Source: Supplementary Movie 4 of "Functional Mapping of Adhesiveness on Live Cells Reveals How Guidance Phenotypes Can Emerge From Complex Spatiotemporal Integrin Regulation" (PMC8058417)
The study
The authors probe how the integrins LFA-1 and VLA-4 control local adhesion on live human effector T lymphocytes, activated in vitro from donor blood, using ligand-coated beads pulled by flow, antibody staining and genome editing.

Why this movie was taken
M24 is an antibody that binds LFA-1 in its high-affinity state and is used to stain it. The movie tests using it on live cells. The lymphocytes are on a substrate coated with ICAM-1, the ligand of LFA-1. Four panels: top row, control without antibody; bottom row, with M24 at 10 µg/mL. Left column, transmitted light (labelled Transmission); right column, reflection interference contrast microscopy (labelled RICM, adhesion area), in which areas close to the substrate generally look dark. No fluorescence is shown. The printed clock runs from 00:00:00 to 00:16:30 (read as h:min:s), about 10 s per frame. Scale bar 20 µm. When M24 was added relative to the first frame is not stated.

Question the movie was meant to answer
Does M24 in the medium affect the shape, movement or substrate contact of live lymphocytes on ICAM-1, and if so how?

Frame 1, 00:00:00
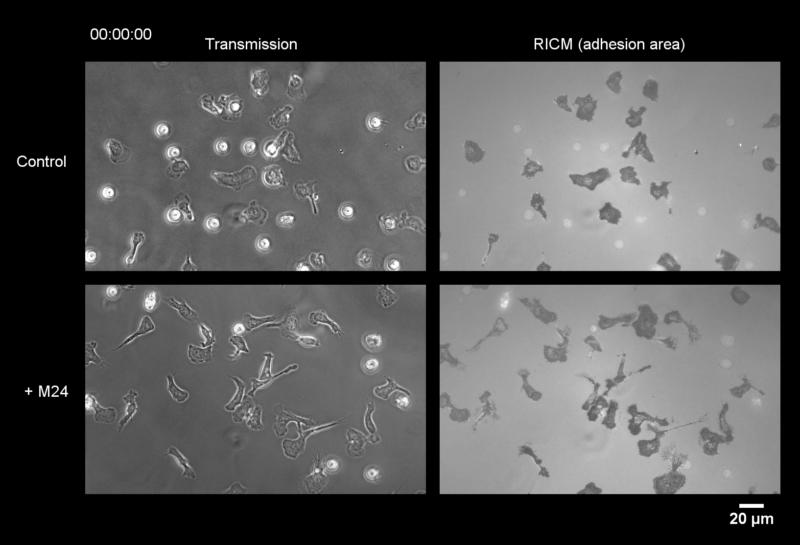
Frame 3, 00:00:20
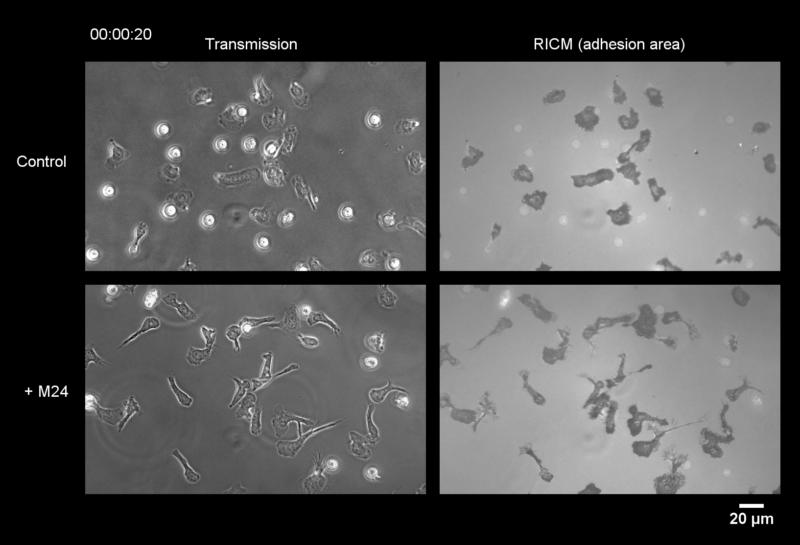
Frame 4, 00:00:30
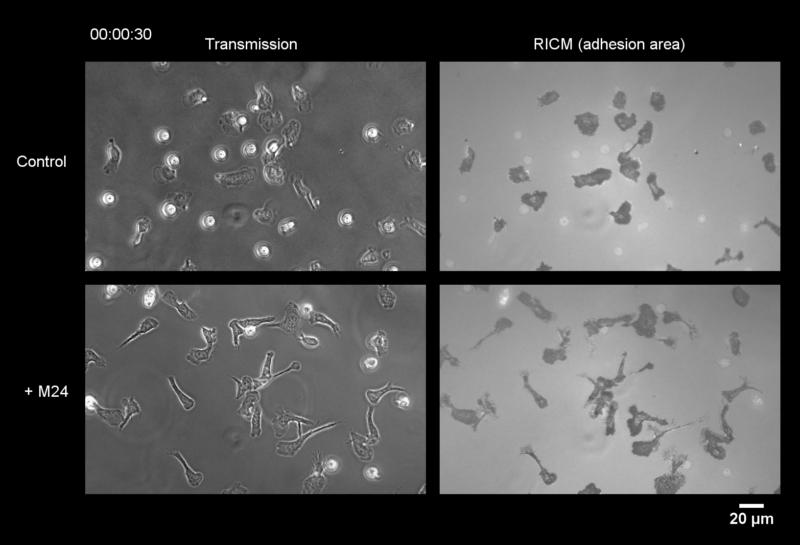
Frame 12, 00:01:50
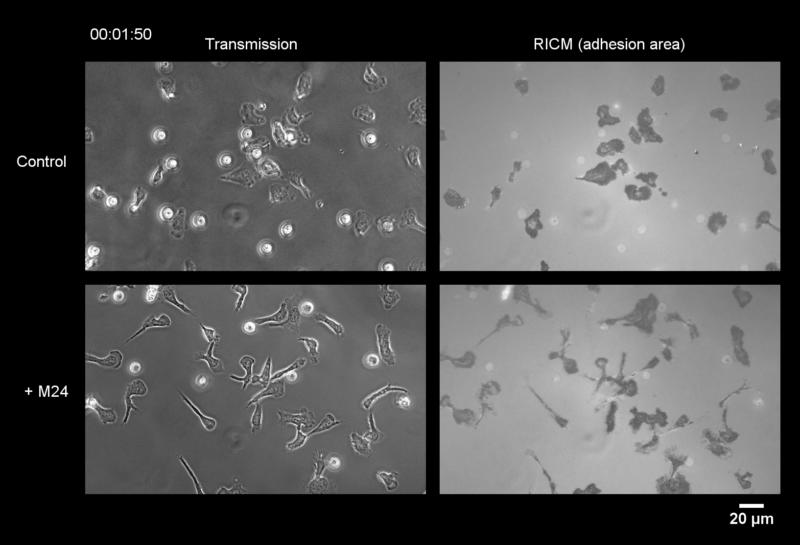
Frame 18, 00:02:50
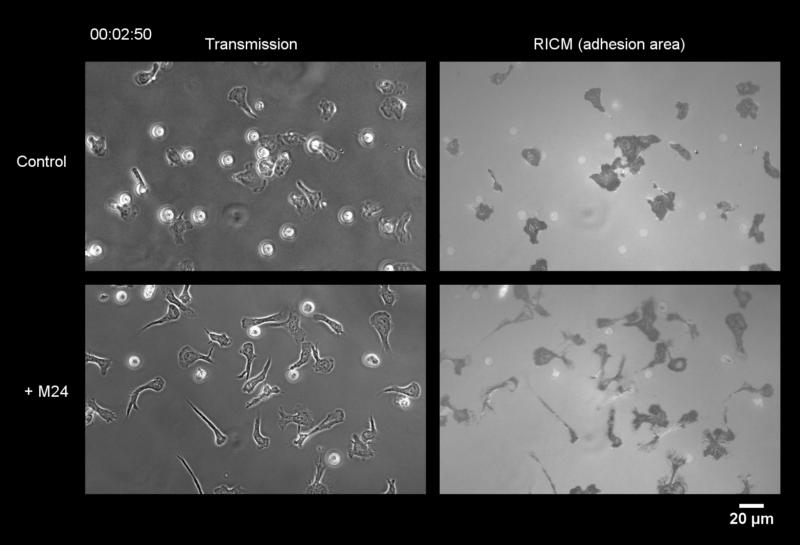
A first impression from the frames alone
M24-treated cells crawl as tethered, stretched bodies: fronts advance while rears stay on the ICAM-1. Seen: M24-treated cells keep long narrow rears with dark RICM contact and often pivot around fixed tail tips, while most controls carry compact footprints. The difference is present at clock zero and lasts to the end. Established: LFA-1 must release ICAM-1 at the rear for T cells to move on, and M24 can stabilise high-affinity LFA-1. Inference: the stain probably prolongs bonds and so alters the state it is meant to report. With one field per condition, no isotype antibody and no view before addition, the cause is not proven.

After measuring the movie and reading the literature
Antibody stain makes crawling T cells stick and stretch
In the one field filmed with the M24 antibody, T cells on ICAM-1 are longer, stay attached longer and move about a third as fast as in the untreated field, as the source paper says, but most tracked cells are slowed rather than stopped and few keep a truly fixed tail.

What cannot be tested comes first: this movie has one field per condition, no isotype or Fab control and no view of the same cells before M24. It can show a difference between fields, not its cause.

The difference is large. A crawling T cell must let go behind as fast as it grips in front, and on ICAM-1 the grip is LFA-1. Control footprints are compact and M24 footprints stretched (median longest diameter 22.6 vs 33.1 µm, 57 tracks each; solidity 0.89 vs 0.62). After one minute 24% of control contact is still in place, against 61% with M24; after five minutes control is near chance and M24 is not. Median movement in a minute is 20.8 vs 7.6 µm. Drift and duplicate frames were not found, and transmission shows the same shapes.

The first reader's wording goes too far in two ways. The difference is present at clock zero but grows: the narrow part of the M24 footprint rises from about a quarter to nearly half. And rears mostly do not stay: only 5 of 57 M24 tracks combine a moving head with a fixed tail, while in 37 both ends move, though end assignment is noisy. In one cell followed by kymograph the front goes about 82 µm in 5.5 minutes and the rear is dragged about 65 µm behind. Contact lasts longer in broad as well as narrow regions, so a rear-specific effect is not shown.

Movie 3 gives mixed support. After the M24 signal appears, cells lengthen slightly and contact overlap rises, with stained tails; but speed does not fall, length does not return after rinsing, and few cells are in view.

The source paper already reports this: impaired uropod detachment and global arrest, put down to M24's activating effect, which is why its cells were fixed before staining. Figure 8 shows only those fixed cells. 'Arrest' is too strong for this field: about 10 of 57 tracks move under 3 µm per minute and 18 of 57 exceed 10 µm. The nearest other paper opened, PMC2994845, describes a similar stretched, rear-attached, slowed T cell when calpain-dependent LFA-1 turnover is blocked.

Prolonged LFA-1/ICAM-1 bonds are the likeliest cause, about 70%, by inference. Signalling or cross-linking by the antibody remains open. New here are only the numbers and the correction from stopped to slowed, so interest is low.

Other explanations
1. Cross-linking or outside-in signalling by intact antibody as the main route: about 18%. For: not controlled in the passages read. Against: nothing measured here. Still an M24 effect.
2. Different field, coating or cell density, not M24: about 7%. For: one field each, and contact covers more of the M24 field (about 14% vs 8% early). Against: authors' attribution; weak lengthening within Video_3.
3. Phototoxicity or ageing: about 3%. Control filmed for the same clock time does not slow (17.1 then 21.4 µm per 60 s); exposure per field is unknown.
4. Image artefact: about 2%. Drift and duplicates checked; three thresholds agree on shape; transmission shows the same shapes.

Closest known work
PMC8058417, source paper (opened): same movie, same conclusion. What is left: numbers, and that most tracked cells are slowed rather than arrested in this field.
PMC2994845 (opened), nearest other paper: calpain inhibition in T cells on ICAM-1 gives attached trailing edge, lost uropod, elongation, thin rear extensions and 76.6% slowing by calpeptin, explained by a held rear and a still-advancing front. Differs: mAb 24 is only a stain after fixation there.
PMC4136924 (opened): Mst1 deficiency or myosin inhibition gives elongated uropods that detach poorly; no M24 in the passages read.
PMC5062559 (opened): m24 on fixed migrating T cells; no live effect in the passages read.
PMC5013657 (opened): mAb24 as reporter on live neutrophils; passages read do not test this.
PMC2171424 and PMC2234373 could not be opened and are not used.

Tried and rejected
Fixed tail with advancing head as the general rule: rejected, 5 of 57 tracks. Rear-specific dwell: not shown, broad regions persist too; narrow shapes also lose overlap more easily. Contact gain/loss as a front-versus-rear test: dropped, the two balance by construction when area is steady. Faint filaments: rise in M24 (1.7 to 49.5 µm per frame) and in control (0 to 10.7), detector missed many visible lines, not relied on. Slowing in Video_3: not found. First tracking script gave no output and was rewritten. Tracking keeps isolated, mid-sized footprints for 7 or more frames, so clustered cells and abrupt shape changes are under-sampled.

